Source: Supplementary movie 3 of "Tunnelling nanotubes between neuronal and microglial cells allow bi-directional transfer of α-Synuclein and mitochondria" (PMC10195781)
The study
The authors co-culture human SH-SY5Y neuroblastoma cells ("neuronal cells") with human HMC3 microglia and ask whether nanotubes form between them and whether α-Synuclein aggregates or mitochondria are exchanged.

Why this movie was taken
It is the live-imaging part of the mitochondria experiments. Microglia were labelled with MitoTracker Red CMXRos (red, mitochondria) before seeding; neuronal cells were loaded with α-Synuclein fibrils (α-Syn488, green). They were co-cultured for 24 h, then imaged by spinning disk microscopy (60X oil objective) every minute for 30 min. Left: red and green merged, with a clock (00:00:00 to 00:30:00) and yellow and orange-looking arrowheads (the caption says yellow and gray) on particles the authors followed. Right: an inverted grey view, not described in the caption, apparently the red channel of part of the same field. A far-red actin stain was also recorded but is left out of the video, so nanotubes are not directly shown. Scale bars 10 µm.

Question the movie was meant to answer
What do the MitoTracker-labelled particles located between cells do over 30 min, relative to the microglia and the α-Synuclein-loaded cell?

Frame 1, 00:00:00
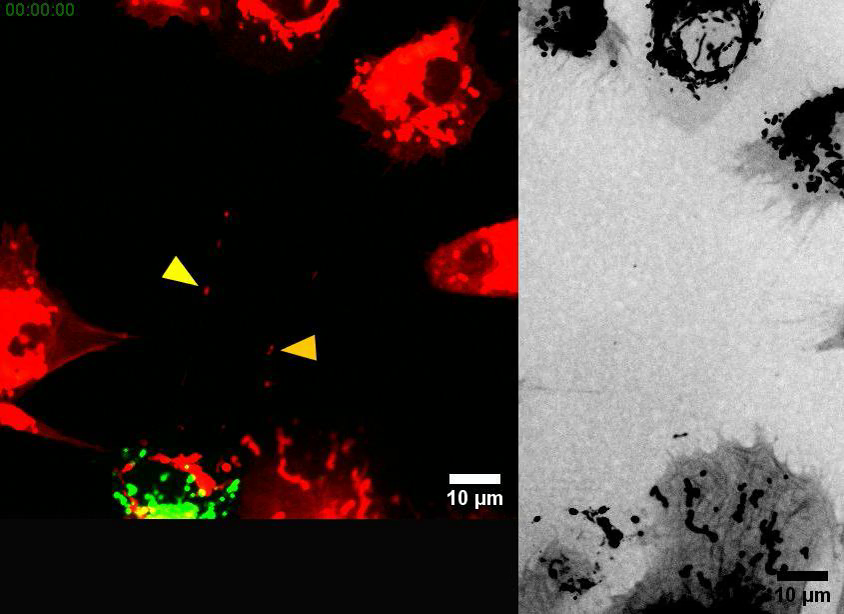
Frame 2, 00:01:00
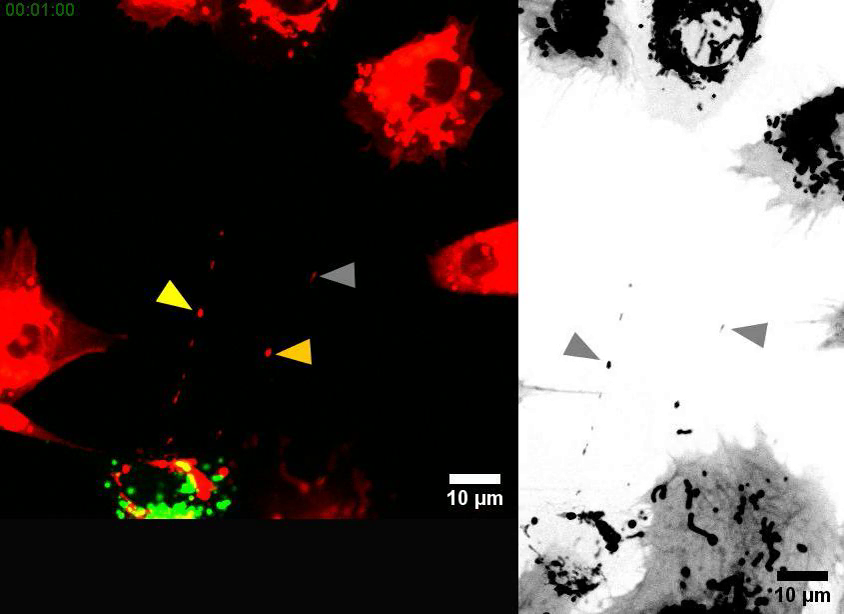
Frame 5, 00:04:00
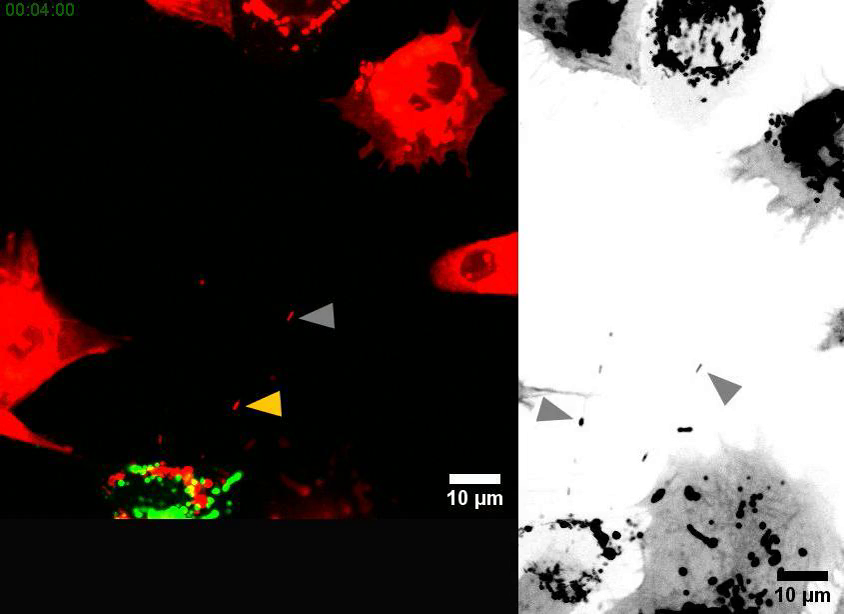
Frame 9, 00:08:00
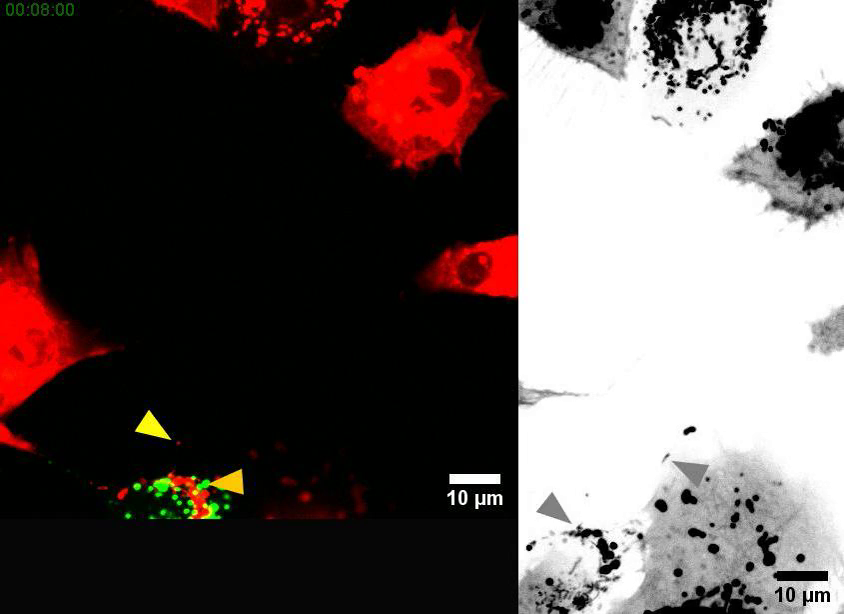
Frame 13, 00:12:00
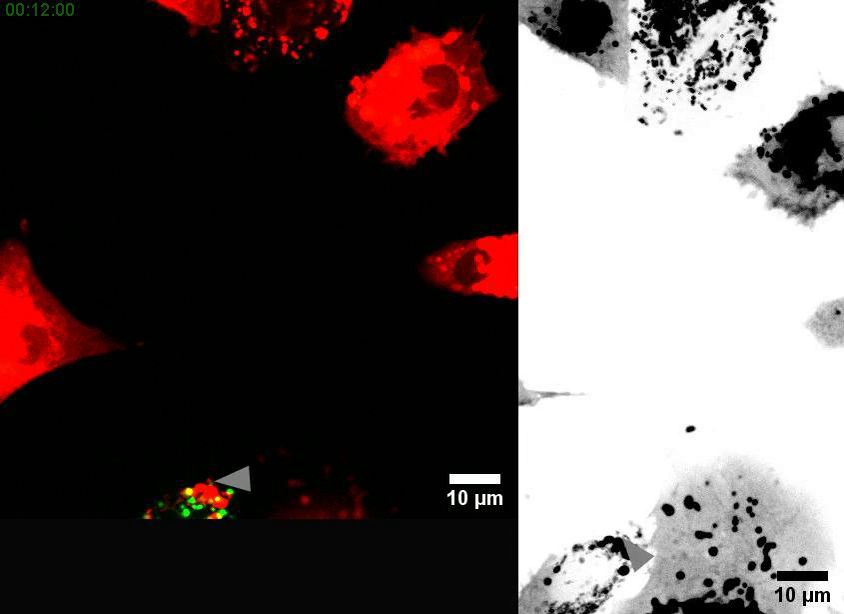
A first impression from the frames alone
Inward traffic coincides with contraction of the loaded cell: the particles may ride its own retracting processes. Seen: followed particles on two roughly parallel lines move only toward the loaded cell and reach its rim by 12 min. The cell's outer bodies draw inward at 8-12 min, and afterwards the gap stays empty of inbound files. No followed particle is seen leaving a microglial cell. Inference: long thin processes of the loaded cell, collapsing and carrying dye-labelled organelles home, would explain the one-way motion, the limited supply and the elongated shape without any intercellular transfer. The rim recedes less than the particles travel, so the thin processes themselves would have to shorten.

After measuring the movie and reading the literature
Mitochondria in one file move in lockstep
In one movie of one diseased cell, two files of red particles each moved toward the cell in lockstep with nearly fixed gaps, which looks more like whole threads being hauled in than organelles walking separately along a bridge.

The deciding test is missing: the far-red actin movie is not supplied, so nobody can see from these files whether the strands move or who owns them. What follows concerns one loaded cell and two files of particles.

The authors present the particles as mitochondria travelling in nanotubes from microglia. The first reader suspected the loaded cell was pulling in its own processes.

The one-way motion is real in 2 of 2 files. Particles move only toward the loaded cell, and none follows from above. Stage drift does not explain it.

The first reader's timing argument is weak. The rim recedes 5 µm against about 45 µm of travel, rim and particle steps correlate at only 0.30, and the green bodies collapse mostly after frame 7. Green area also falls in movies 2 and 4, where cargo moves outward or both ways.

What does support hauling is lockstep. Three left-file particles pause and jump together over six intervals (r at least 0.995), two right-file particles do likewise (r = 0.94), and the two files keep different rhythms. Spacing is nearly kept and compresses only near the cell. Because hand linking could favour this result, I tested file A without linking: one common shift per interval matched more particles than chance overall (p below 0.001 in four band widths), and at 14 and 18 px it returned the same shifts. Individual intervals are less secure, notably frames 4-5 (p = 0.16 at 14 px), and narrow bands gave other shifts there. A left-panel version failed on frames 4-6.

One crossing microglial process dips about 7 pixels toward the loaded cell in frame 6 and partly relaxes. It is a single, small event.

The lockstep is not shown to be special to this movie. In movies 2 and 4, two of four strands showed no shared shift and two were modestly above chance, with stationary objects not removed.

Figure 5 shows actin on both files at one time, and its branch lies where the microglial process meets the left file. No green aggregates lie on the left file, which speaks against the loaded cell's own process; its abundant MitoTracker from the start speaks for it, since this dye can pass between cells.

I put en bloc hauling at about 65%, ownership by the loaded cell at about 40%, and leave transfer undecided. Docked mitochondria retracting together in axons are the nearest precedent, and viruses share one speed per protrusion. This is a new case of a known kind.

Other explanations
1. Independent motors in a stable nanotube (authors' implied view): about 10%. For: inward motion along actin; g and o do differ by up to 8 px per step. Against: lockstep.
2. Particles bound to one sliding cable or flowing core while the strand's membrane stays put: about 25%. For: shared speed per protrusion is known for HPV, 1.6 and 2.9 µm/min (PMC2518865); lower particles lag. Against: peaks of 8-13 µm/min, stop-and-go, one dip of the crossing process.
3. Microglial strand pulled in or engulfed, a form of transfer: about 25%, counted inside the leading reading. For: dye was loaded in microglia. Against: no visible red continuity with upper microglia, though sensitivity is poor. Untested.
4. Lateral stage drift: excluded. Focus change may explain fading.
5. Phototoxicity as trigger: compatible with any of these; blebbing in frames 20-31; untested.

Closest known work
Nearest, opened in part: PMC5544698. MitoTracker-labelled docked mitochondria mark bulk axon movement and retract together after nocodazole. Same: docked mitochondria report en bloc retraction. Differs: chick axons, about 27 µm/h, no co-culture. Left as new: lockstep in a published nanotube-transfer sequence.
PMC2518865 (opened in part): virus particles share one inward speed per actin protrusion. Same: one-way shared motion. Differs: surface virus, slower.
PMC13030966 (opened in part) and PMC10917768 (opened in part): MitoTracker signal passes between cells without proving mitochondrial transfer. Not about motion.
PMC3823856, PMC6890775 (abstracts only).
Searches for retraction read as nanotube transfer gave no direct match.

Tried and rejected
Rim recession as predictor of particle steps: r = 0.30. First green outline contaminated by arrowheads and replaced. Continuous red line to upper cells in frame 1: none seen, poor sensitivity. Left-panel link-free test failed on frames 4-6 because detection missed particles. Right-panel link-free test first run with an 11 px band dropped particle c in frame 5; all four bands are reported, and no single band was fixed beforehand. Co-motion test in movies 2 and 4 was mixed, 2 of 4 strands above chance. Green on file A: none in frames 2-9, dim aggregates could be missed.

